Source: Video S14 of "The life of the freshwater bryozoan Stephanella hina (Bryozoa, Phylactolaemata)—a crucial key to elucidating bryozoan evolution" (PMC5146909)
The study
The authors film live colonies and single zooids of Stephanella hina, collected from ponds in Japan, to document their form and behaviour. They also separate zooids from colonies and strip off the ectocyst, the transparent jelly-like outer tube.

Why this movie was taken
It belongs to the ectocyst-removal experiments. A single zooid was freed of its ectocyst by severing the basal attachment site, in most cases with forceps. In an intact zooid, a paired retractor muscle runs from the basal side to the base of the lophophore (tentacle crown) and parts of the gut. The text describes tapping such animals; the caption does not state the stimulus used here. Single view, stereomicroscope with camera, no stain or fluorescent marker. Colours are natural: tentacles, epistome and distal pharynx have a reddish-brownish hue, while gut colour varies. The view differs between the first and last frames. No clock or scale bar is seen in these frames; frame interval and scale are not given.

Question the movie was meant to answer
How does a zooid without its ectocyst behave during the retraction response?

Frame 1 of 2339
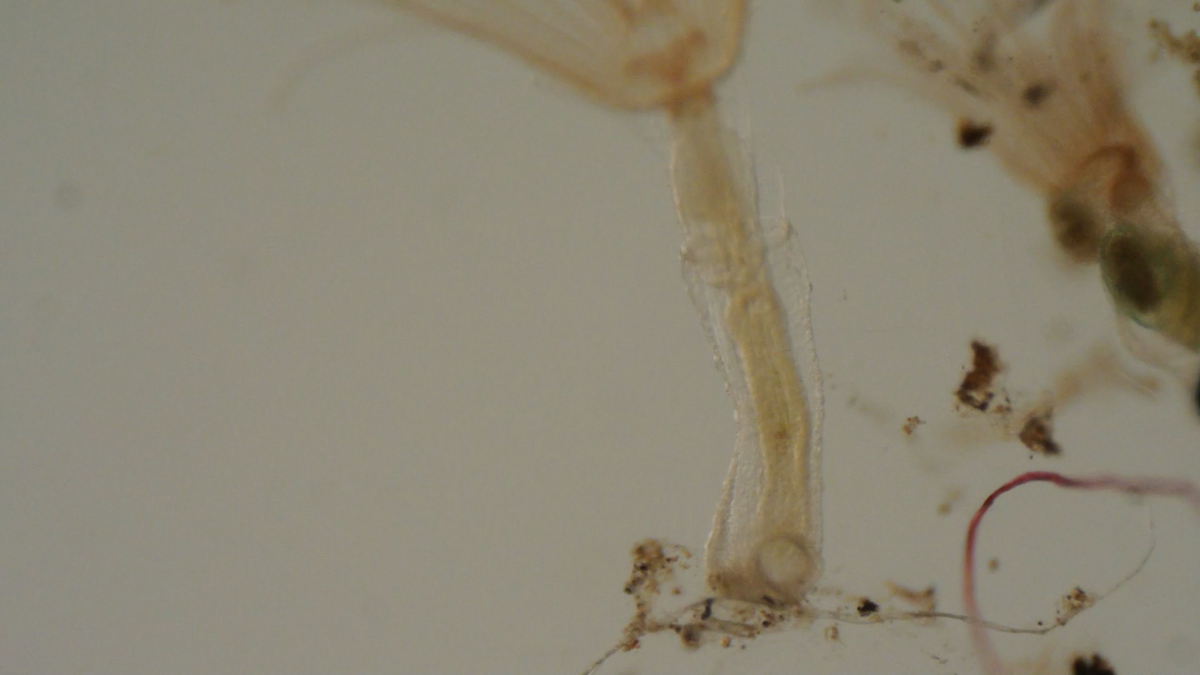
The polypide of *Stephanella hina*, the part of a zooid made of tentacle crown and gut, is everted in the feeding posture. The central zooid spreads its reddish-brown lophophore on a narrow neck, with a pale yellowish gut running down inside a thin, transparent covering to the base. A second zooid beside it, out of focus, also holds its tentacles out above a gut with dark contents, probably food.

In phylactolaemates generally, tentacle cilia drive water and particles toward the mouth, and the gut is U-shaped. Body-wall muscle pressurises the coelomic fluid and pushes the polypide out slowly. The paired retractor muscle, anchored basally and attached to the lophophore base and gut, pulls it back quickly when the animal is disturbed.

The experiment asks what that pull does once the jelly-like ectocyst is gone. Outer support and a firm basal anchor may be what turns muscle shortening into withdrawal into the body; without them, the whole zooid might instead shorten or buckle.

Neither zooid is retracted now, so this is the baseline. One frame cannot show whether the central animal's loose, ragged-edged covering is body wall or residual ectocyst, nor identify the round body at its base.

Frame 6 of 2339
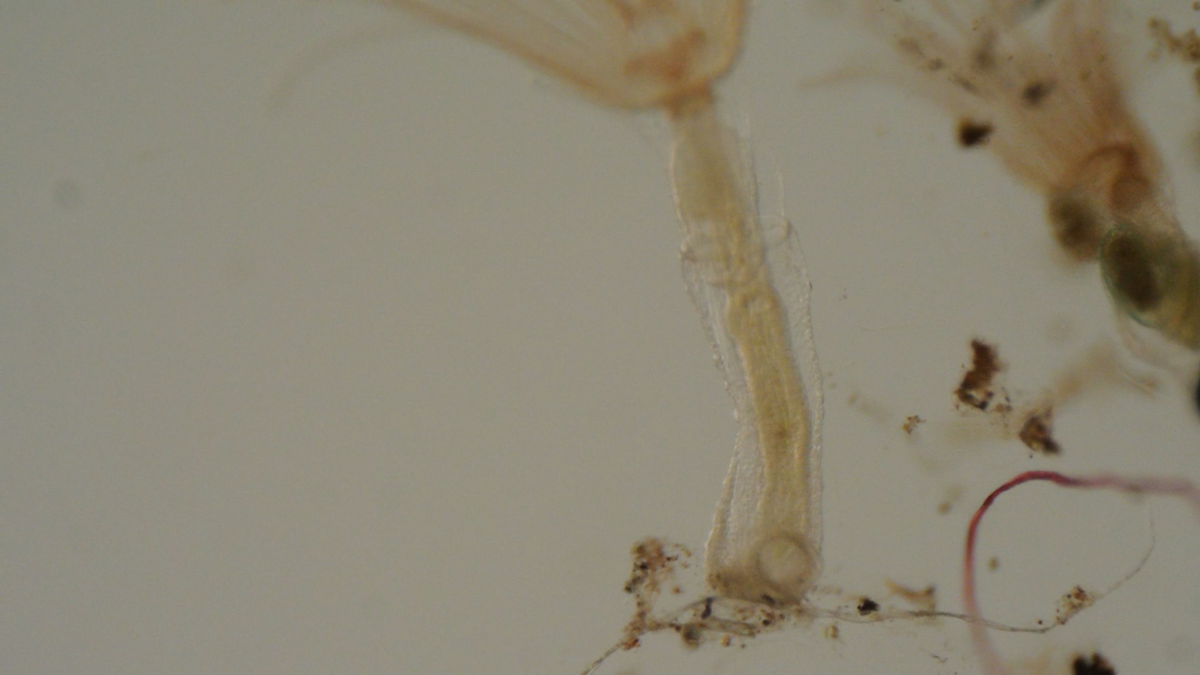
Both zooids stay everted, and no retraction has begun. In the central animal, the lophophore base, the neck and the pale gut keep the same length and position relative to the basal end, so the retractor muscle has produced no visible shortening. The neighbour's tentacle crown and dark gut contents also hold their places.

Holding this posture probably needs little retractor tension, with enough coelomic pressure to keep the polypide extended. If so, the central zooid's body wall can still hold that pressure after the handling, but unchanged frames cannot separate active pressure from a polypide simply at rest. Five frames are also too few to judge slow gut movements, and ciliary beating is not resolved here. The baseline for the retraction test therefore stands.

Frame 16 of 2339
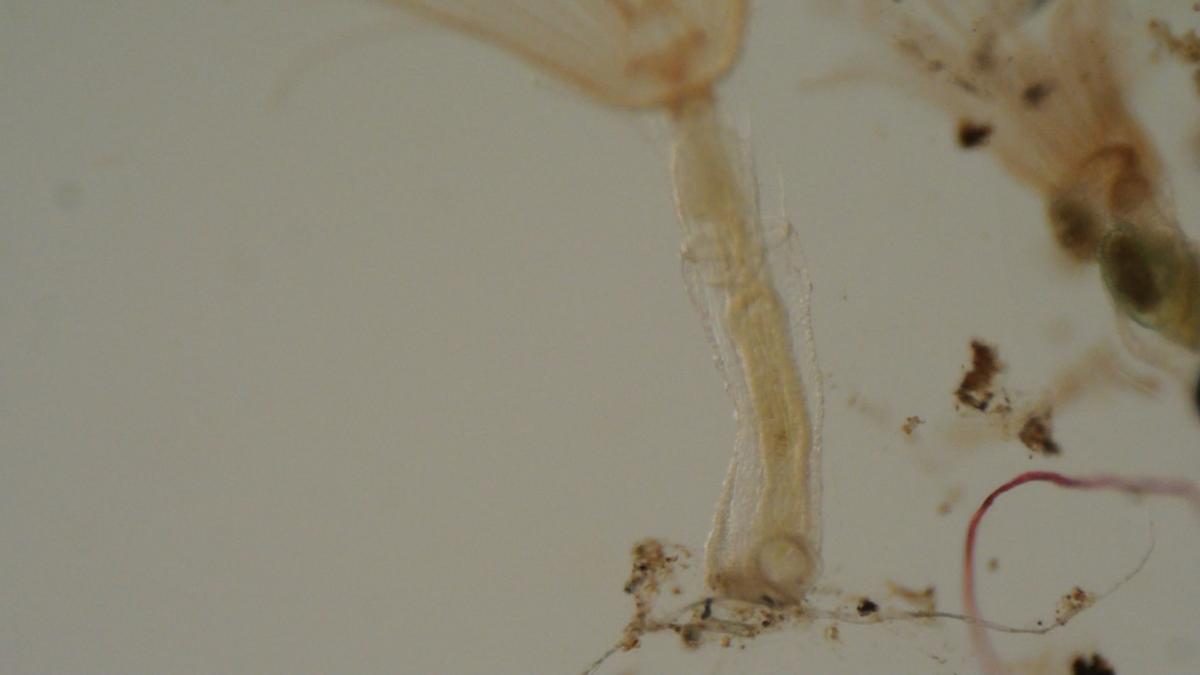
The central zooid is still in its undisturbed, everted state, and the retractor muscle has not fired. Its lophophore base stays at the same distance from the basal end, and the neck and the gut inside the transparent covering show no shortening, buckling or folding. The neighbour's tentacle crown and dark gut contents also hold still, so neither animal shows a startle response.

The small dark mark partway down the central gut is essentially in place, so no peristaltic transport of contents can be claimed over these ten frames. Gut muscle may be quiet, or its waves may be too slow to show in so short a stretch. The steady posture fits a retractor at low tension, but it does not yet test what that muscle does without the ectocyst.

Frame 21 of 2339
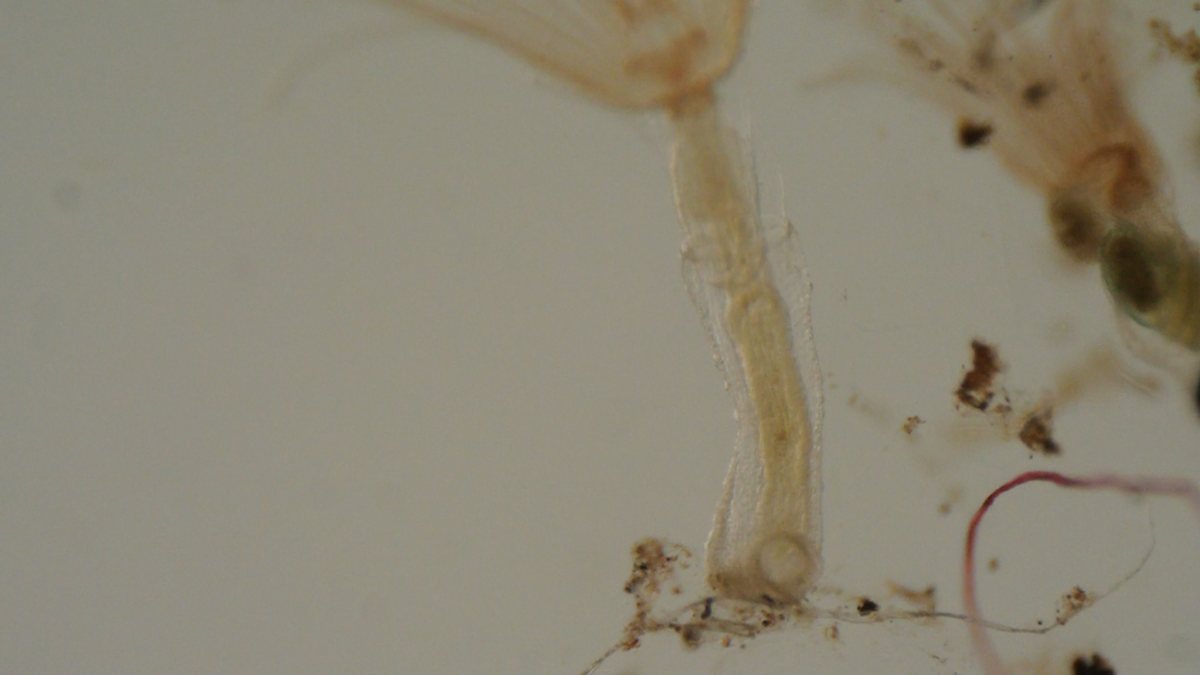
Neither zooid visibly changed over these five frames: both polypides remain everted, and the retraction response has not begun. In the central animal, the lophophore base, neck and gut keep their lengths relative to the basal end, and the transparent covering shows no new wrinkle that would betray a pull from the retractor muscle. The neighbour's tentacle crown, the arched reddish-brown structure at its base and the dark gut contents also hold position.

This only extends the baseline. It tells us that no stimulus strong enough to trigger withdrawal has yet acted, or that the animals have not yet answered one. Since retraction in phylactolaemates is generally fast, while eversion is slow, even a partial twitch of the retractor should show as a shift of the lophophore base toward the basal end, and none appears here.

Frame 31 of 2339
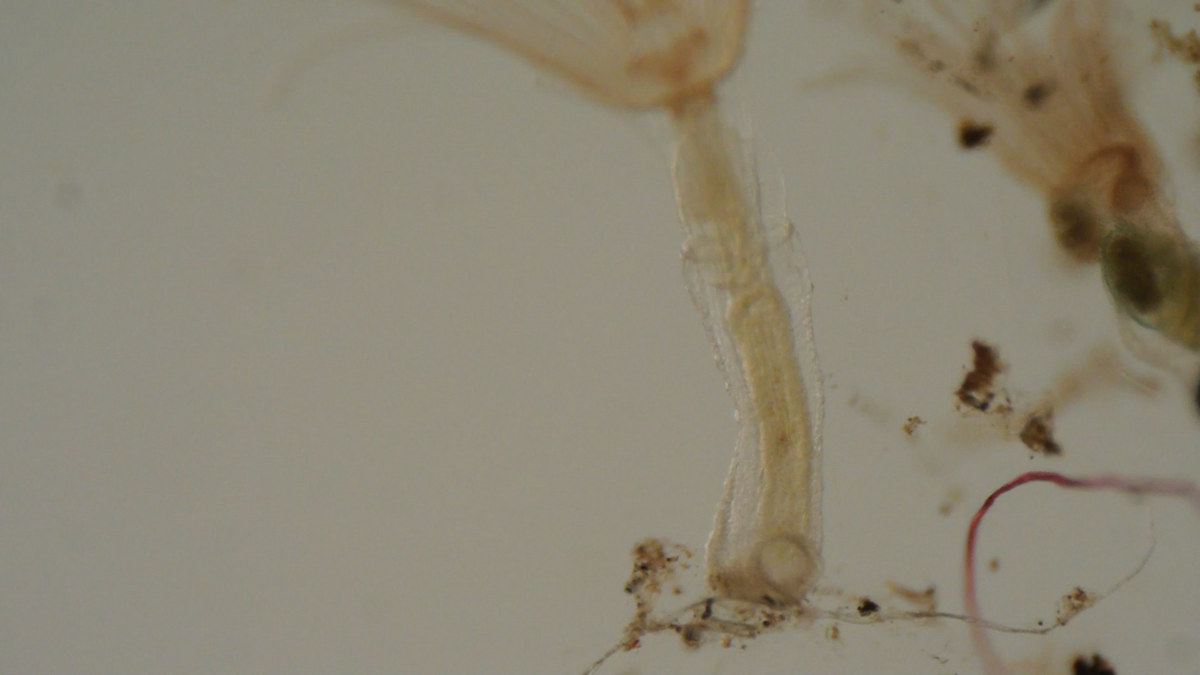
The retractor muscle of the central zooid still has not visibly shortened. The lophophore base and neck keep their distance from the basal end, and the transparent covering does not buckle. The neighbour's tentacle crown and dark gut contents also stay put, so neither zooid has begun withdrawing.

The only activity is in the central gut. The constriction near its upper end looks slightly more rounded in outline, and the dark mark lower down has crept toward the basal end since the first frame, by about 1% of the body length. Because the lophophore base and basal end do not move with it, a slow local contraction or slackening of the gut wall explains this better than a retractor pull. So small a shift is not food transport, and peristalsis remains unproven. The retraction test itself has yet to begin.

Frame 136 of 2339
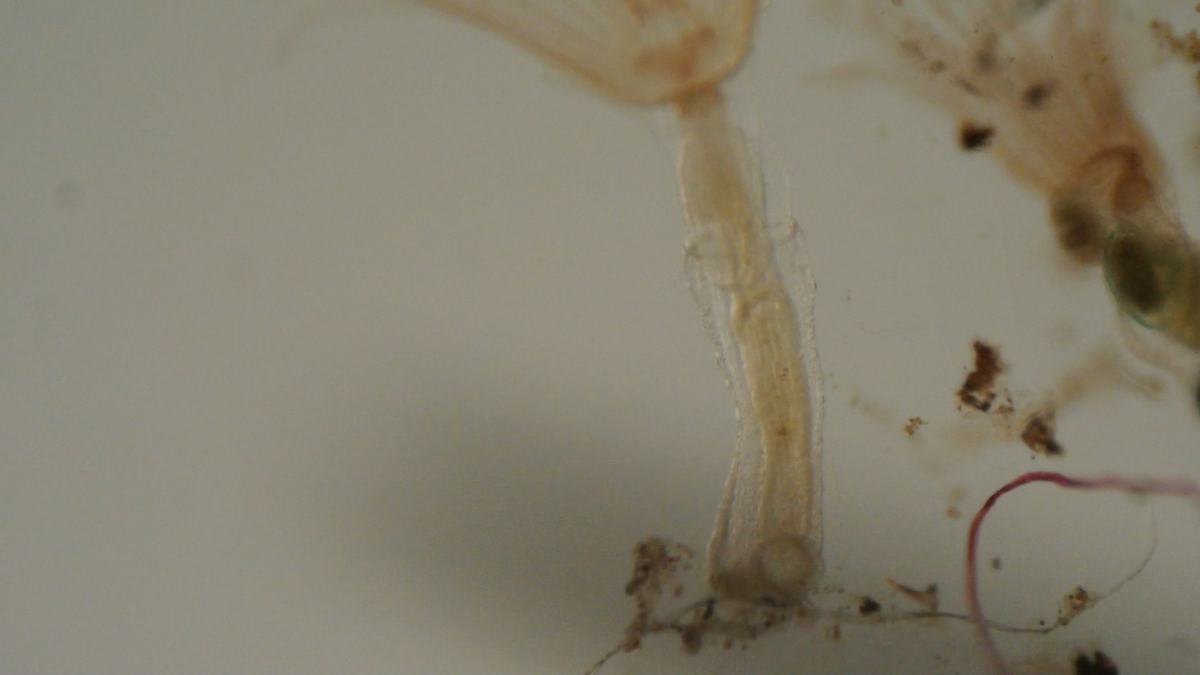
The central zooid's gut has changed shape while its retractor muscle still shows no withdrawal. The junction near the gut's upper end, rounded before, now looks folded with a small knob on one side. A shallow notch has appeared in the wall just below the dark mark, and the mark has crept back toward the lophophore to about where it began. This new shape then holds steady late in the interval, so it is probably a slow contraction of gut-wall muscle. In phylactolaemates generally, such contractions mix and move food; here the mark's to-and-fro shift looks like mixing, with no travelling wave or net transport. A slight rotation of the gut could contribute.

The lophophore base and neck lean slightly toward the neighbour without shortening, so a gentle body-wall movement or water flow is likelier than a retractor pull. The transparent covering does not buckle, and the neighbour stays everted.

A blurred shadow passes over the field and now lies beside the central zooid's base, perhaps from a tool being brought in. Neither polypide withdraws from it, so shading alone has not triggered retraction so far.

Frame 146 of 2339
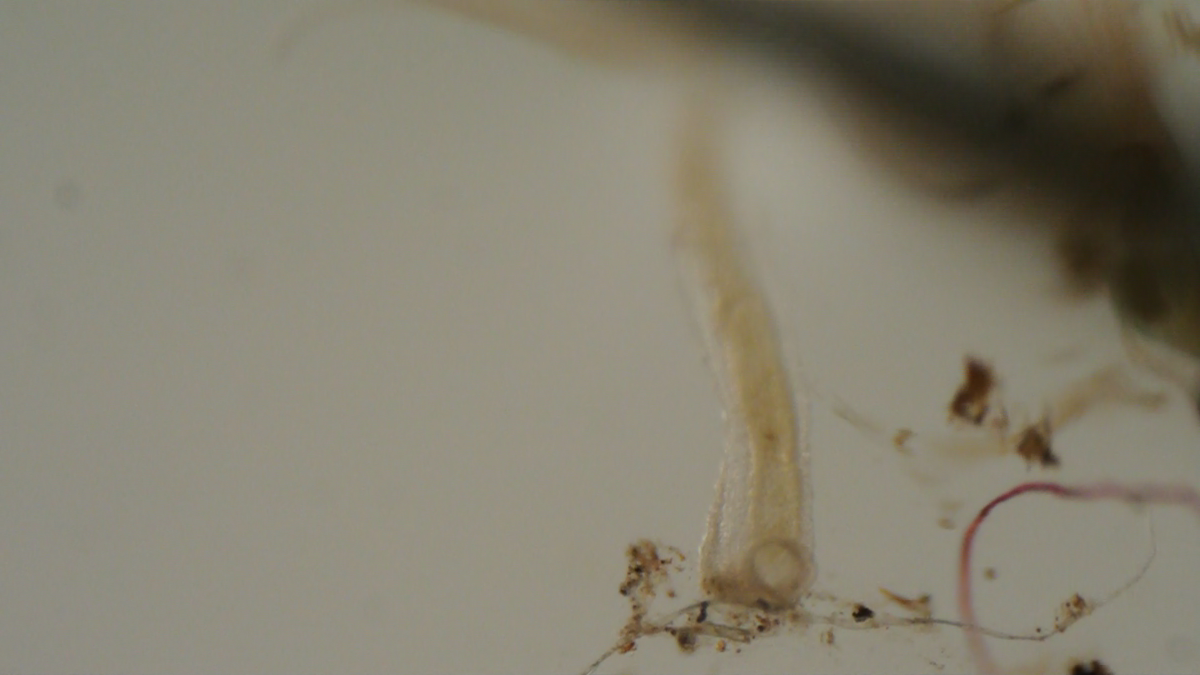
The central zooid is now being pushed mechanically, and its retractor muscle has not visibly answered. The shadow noted earlier has sharpened into a dark tool reaching the lophophore region. As it arrives, the lophophore and neck abruptly move out of focus and slightly away from the basal end, then hold there. Active retraction would draw the lophophore base toward the basal end, so this is better explained as passive displacement or tilting by the tool or the water it moves.

Closer to the base, the dark gut mark and the round basal body keep their spacing, and the transparent covering does not buckle. Their small shift is shared by the surrounding debris, so it is not zooid movement. The polypide therefore bends at its free upper end while its base stays put among the debris.

The delay may mean that contact has been too light or too recent, but blur could hide a small twitch. The neighbour's dark gut contents stay roughly in place, but its crown is too obscured to judge.

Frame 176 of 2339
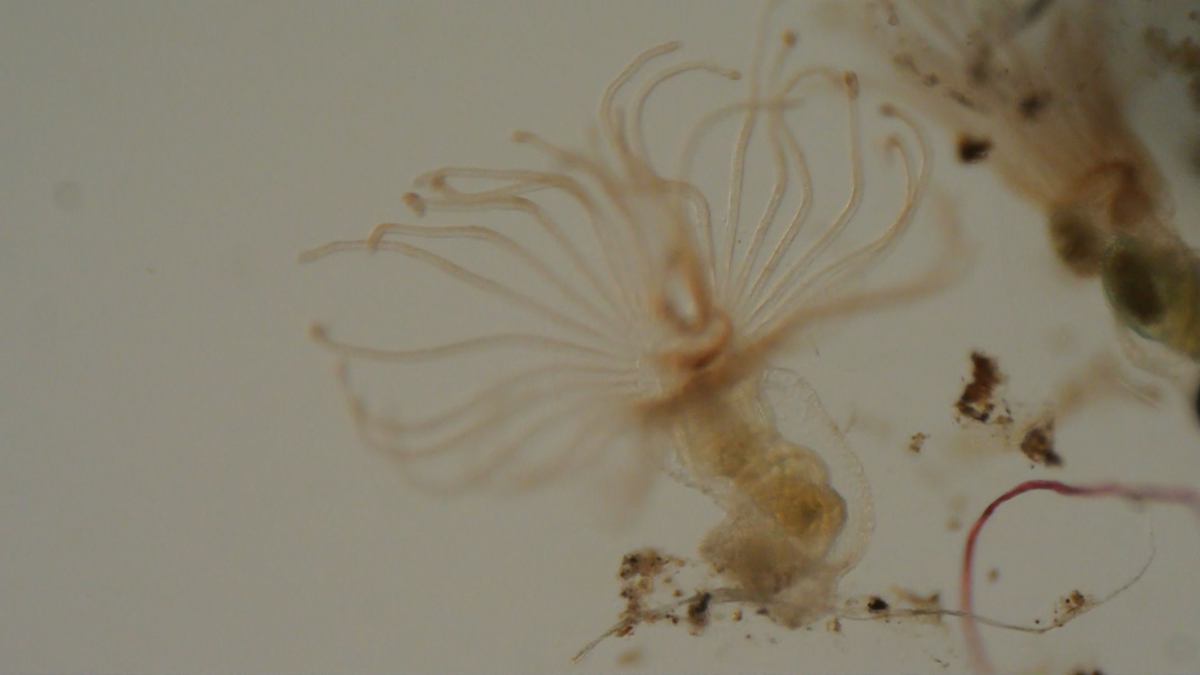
The central zooid's retractor muscle has now fired, and without the ectocyst its pull collapses the body but does not hide the crown. The polypide is still at full length after the tool leaves its crown and shoves the neighbour aside, and even as that push jolts the surrounding material. Within the next four frames, the lophophore base comes to about half its former distance from the basal end. The basal end moves too: with its strand of debris it is lifted toward the crown by nearly a tenth of the resting body length relative to a nearby fibre, then partly settles. The retractor therefore draws both ends together, as expected if the base is only weakly anchored.

The gut buckles sideways into thick folds, while the transparent covering bulges loosely beside it. Shortening has outpaced any retreat into the body: the crown stays outside. Probably the unsupported body wall shortens with the polypide, while trapped coelomic fluid pushes it outward.

After this fast phase the body stays short, and the tentacles splay from a funnel into a wide fan with curled tips. This may be tentacle muscle action or passive recoil. The neighbour, though pushed hard, springs back still everted.

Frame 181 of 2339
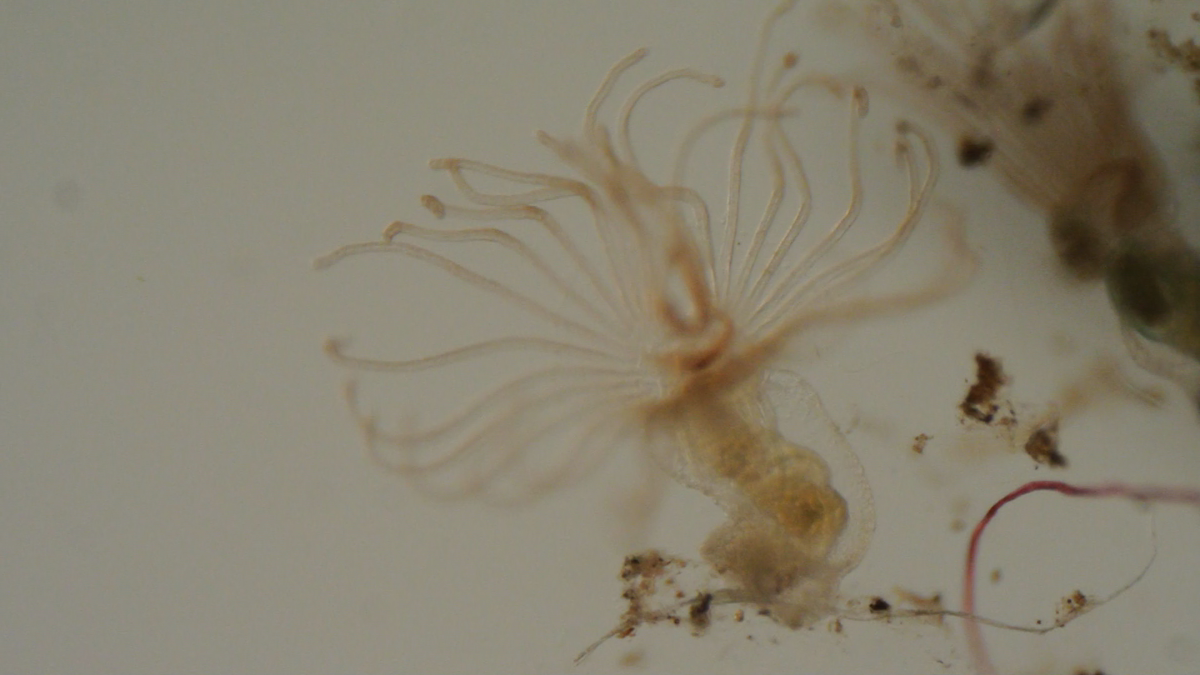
The central zooid is holding its collapsed, shortened state: the fast retractor pull is over, and slow re-eversion has not started. The lophophore base keeps its distance from the basal end, the gut keeps its thick folds, and the bulging covering neither fills nor sags further. The retractor may still be under tension, or it may have relaxed without enough coelomic pressure to re-extend the body; five frames cannot separate these.

Only the tentacles move. Their bases stay fixed while the tips shift: those on the side away from the neighbour draw slightly inward, and several on the facing side swing outward and bend more. Because they do not fold together into a bundle, this is not delayed withdrawal of the crown. Settling after the jerk, water moved by the tool or local tentacle bending could each explain it.

The neighbour darkens under what is probably the tool's shadow, yet its gut and tentacle base hold position, so it has not retracted.

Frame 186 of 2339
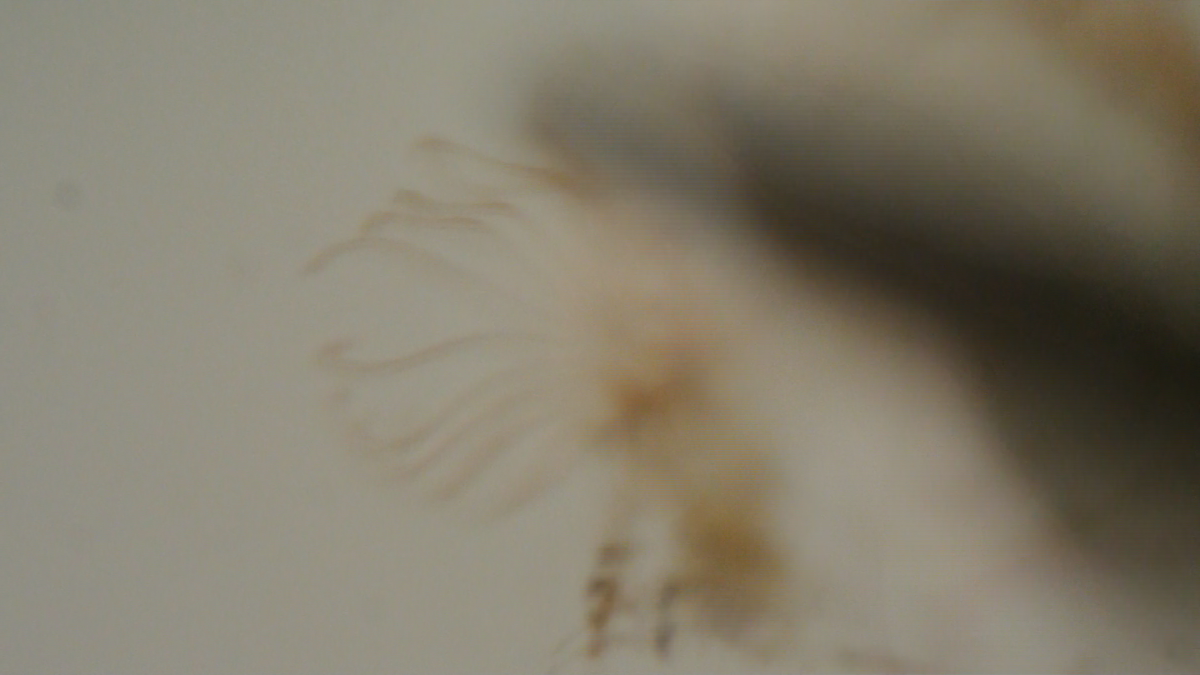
The central zooid is being struck or pushed a second time, and it shows no clear second retraction. The tool sweeps back over the crown within the first few frames. The gut and basal debris then shift together, away from the tool, while the lophophore base keeps roughly its shortened distance from the basal end. That shared shift fits passive displacement of the whole collapsed body better than a new retractor pull, which should bring crown and base closer together.

The visible tentacles on the side away from the tool stay spread, and their tips lag behind the moving body, as flexible tentacles would in water. So renewed disturbance still does not bundle the crown or draw it inside. The retractor may already be near its shortest, or the stimulus may add little to an ongoing contraction; blur could hide a small twitch. The tool hides most of the neighbour, so its response cannot be judged.

